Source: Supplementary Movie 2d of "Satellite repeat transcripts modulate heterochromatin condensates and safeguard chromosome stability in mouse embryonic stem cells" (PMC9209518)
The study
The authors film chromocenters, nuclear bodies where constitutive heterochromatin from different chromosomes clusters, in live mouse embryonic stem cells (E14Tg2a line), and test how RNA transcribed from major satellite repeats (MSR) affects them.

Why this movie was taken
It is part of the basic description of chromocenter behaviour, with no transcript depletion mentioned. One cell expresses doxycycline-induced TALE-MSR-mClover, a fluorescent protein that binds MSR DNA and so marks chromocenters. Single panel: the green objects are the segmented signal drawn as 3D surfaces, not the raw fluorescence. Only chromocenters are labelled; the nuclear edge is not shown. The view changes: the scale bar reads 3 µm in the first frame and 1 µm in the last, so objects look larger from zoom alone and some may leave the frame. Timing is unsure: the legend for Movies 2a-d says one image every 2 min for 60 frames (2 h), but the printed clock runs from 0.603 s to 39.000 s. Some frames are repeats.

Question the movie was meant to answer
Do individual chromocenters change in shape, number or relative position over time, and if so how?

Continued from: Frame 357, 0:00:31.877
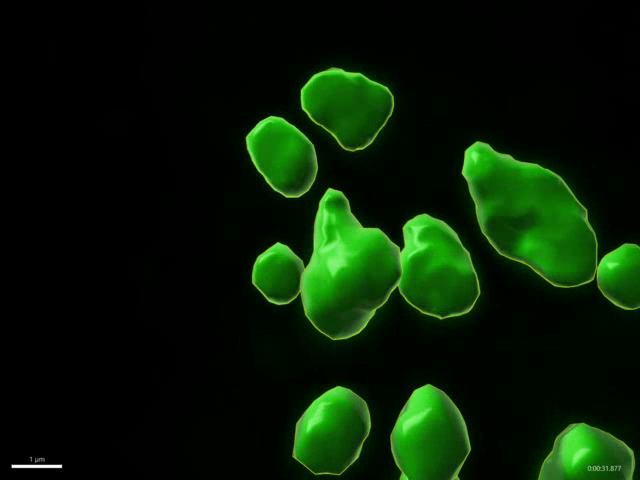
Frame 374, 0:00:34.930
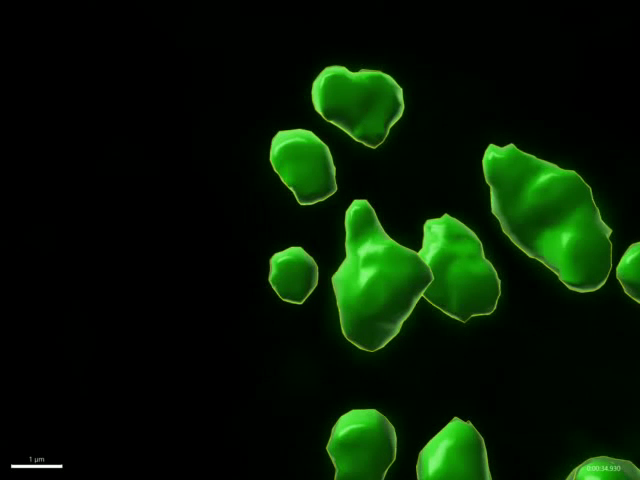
The fission holds through three changes of outline and no chromocenter fuses, although the daughters make their closest approach yet: in the first change their gap dips to about 0.2 µm, then it returns to about 0.3-0.35 µm. In that same step both daughters and the small body beside the old neck move about 0.5 µm the same way. Because that small body was never joined to them, regional chromatin or nuclear motion explains the shared shift without a hidden tether. The lower piece's stub broadens, narrows to a finger, then settles as a wide-based cone, so its satellite chromatin is still probably being pulled and relaxing.

Several close approaches reverse. The small body beside the old neck opens a gap of about 0.25 µm, the bean's round neighbour draws clear, and the upper daughter nearly meets the topmost body before parting. The middle chromocenter passes partly behind the lower piece with a sharp boundary, which favours different depths.

The topmost body gains a cleft over two changes, and the small body beneath the lower piece a waist, both possible early separations or reversible bends. The bodies beneath the lower piece move toward the topmost body, then farther away, so nuclear tilt probably contributes.

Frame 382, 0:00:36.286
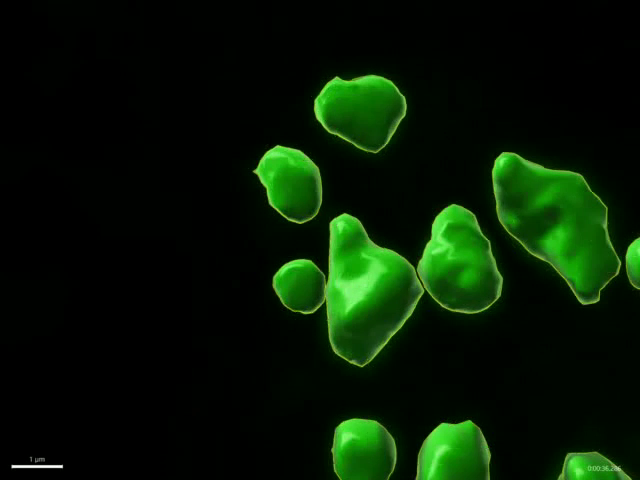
The daughters of the fission remain separate through two changes of outline, and nothing fuses. Their gap stays near 0.3 µm while both shift in nearly the same direction, farther than the topmost body. That again suits shared regional chromatin motion, though a thread too faint to detect and tilt are not excluded.

Two possible early separations I raised did not progress: the waist of the small body beneath the lower piece is gone after the first change, and the topmost body's cleft is nearly filled by the second. Both were probably reversible bends of cohesive satellite chromatin.

The lower piece's far end sharpens, then broadens again, while its stub becomes blunter. The small body beside the old neck closes its gap until their outlines meet, as the middle chromocenter emerges almost clear on the other side. Neither boundary dissolves, so partners are exchanged by proximity, not coalescence. The bean's ends narrow, but it stays whole.

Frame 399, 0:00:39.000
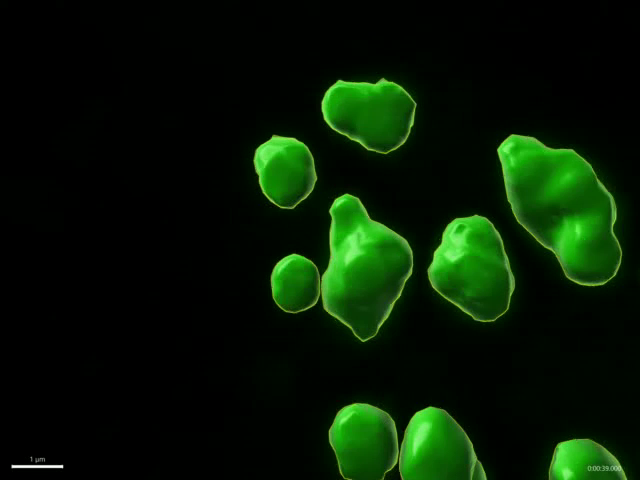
The fission holds to the end of the movie, through three last changes of outline, with no fusion. The daughters' gap widens to about 0.45-0.5 µm, within its earlier range, so they still fluctuate around a separation. The lower piece's stub sharpens, extends into a finger, then shortens to a knob, while a far-end lobe appears for one outline and collapses to a point. Its satellite chromatin thus keeps being drawn out and recoiling, probably through its own chromosomes' movement.

The middle chromocenter draws about 0.3 µm clear of it, another contact that reversed. The small body beneath and its neighbour in the overlapping pair close stepwise from about 0.4 µm to almost touching, but keep their boundary. The bean regains its waist without dividing.

Overall, undisturbed chromocenters change shape continually and shift unevenly by fractions of a micrometre, but change number rarely: one apparent fission and no confirmed fusion among the bodies that could be followed. An unsegmented thread, nuclear tilt and the uncertain clock limit that conclusion.

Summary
Chromocenters gather major satellite repeats from several chromosomes into shared heterochromatin bodies, and TALE-MSR-mClover marks that DNA. This nucleus begins with about eleven. While the clock reads 0.603 s the view only turns, showing separate bodies in a flattened arrangement and one body with two lobes joined by a narrow neck. From about 1 s new outlines arrive once per clock second, 40 images in all (about 78 min if the 2-min legend holds), and the chromocenters deform and shift back and forth, unevenly, by fractions of a micrometre. The neck stretches, shortens and stretches again (about 4.7-10.8 s), then parts at about 11 s. The two pieces stay apart to 39.000 s, their gap varying between about 0.2 and 0.7 µm. The lower piece keeps a stub that repeatedly extends and recoils. Other bodies grow knobs, waists and clefts that mostly reverse, and several close approaches end without fusion. Satellite chromatin therefore behaves as cohesive but pliable, probably held together by its own interactions while its attached chromosomes pull on it. In mouse fibroblasts chromocenters have likewise been described as resembling collapsed chromatin globules rather than HP1 droplets (PMC7163299).

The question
The movie answers this partly. Shape clearly changes: the necked body bends between 0.603 and 2.031 s, and its lower piece and the middle chromocenter differ among 14.241, 27.807 and 39.000 s. Number changes once, by an apparent fission between 10.849 and 11.188 s, with no confirmed fusion; the unsegmented movie of the same cell shows the same break. Cropping prevents a full count afterwards. Relative positions change modestly: the small body beside the old neck is clear of the lower piece at 14.241 s, overlaps it at 27.807 s and sits close beside it at 39.000 s. Nuclear tilt, segmentation, the uncertain clock and the single cell prevent firm rates or generalisation.

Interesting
1. The neck parts near the upper lobe, after its signal had faded to about a third of that lobe's, and its stub persists to the end. Satellite arrays may be anchored there by their own chromosomes. The stub is clear, the cause a guess. Labelling individual centromeres and tracking them with raw fluorescence would test it.

2. Chromocenters meet in projection repeatedly without merging. Contact alone may be insufficient for fusion, because chromosome tethering or surface properties resist it. Confidence is low to moderate, since depth could explain some meetings. Measuring 3D distances, then perturbing HP1 or MSR transcripts, would separate these explanations.

3. The daughters often shift together without steady widening, and the distance between their centres varies less (SD about 0.1 µm) than that of five pairs involving nearby bodies (0.24-0.31 µm). Regional motion explains part of this, because a small body never joined to them moves with both almost as closely. A hidden satellite thread is possible, but the raw signal between them shows none. Confidence is low because the nucleus may tilt. Higher-resolution imaging with a labelled nuclear edge, then laser cutting between the daughters, would test for a link.

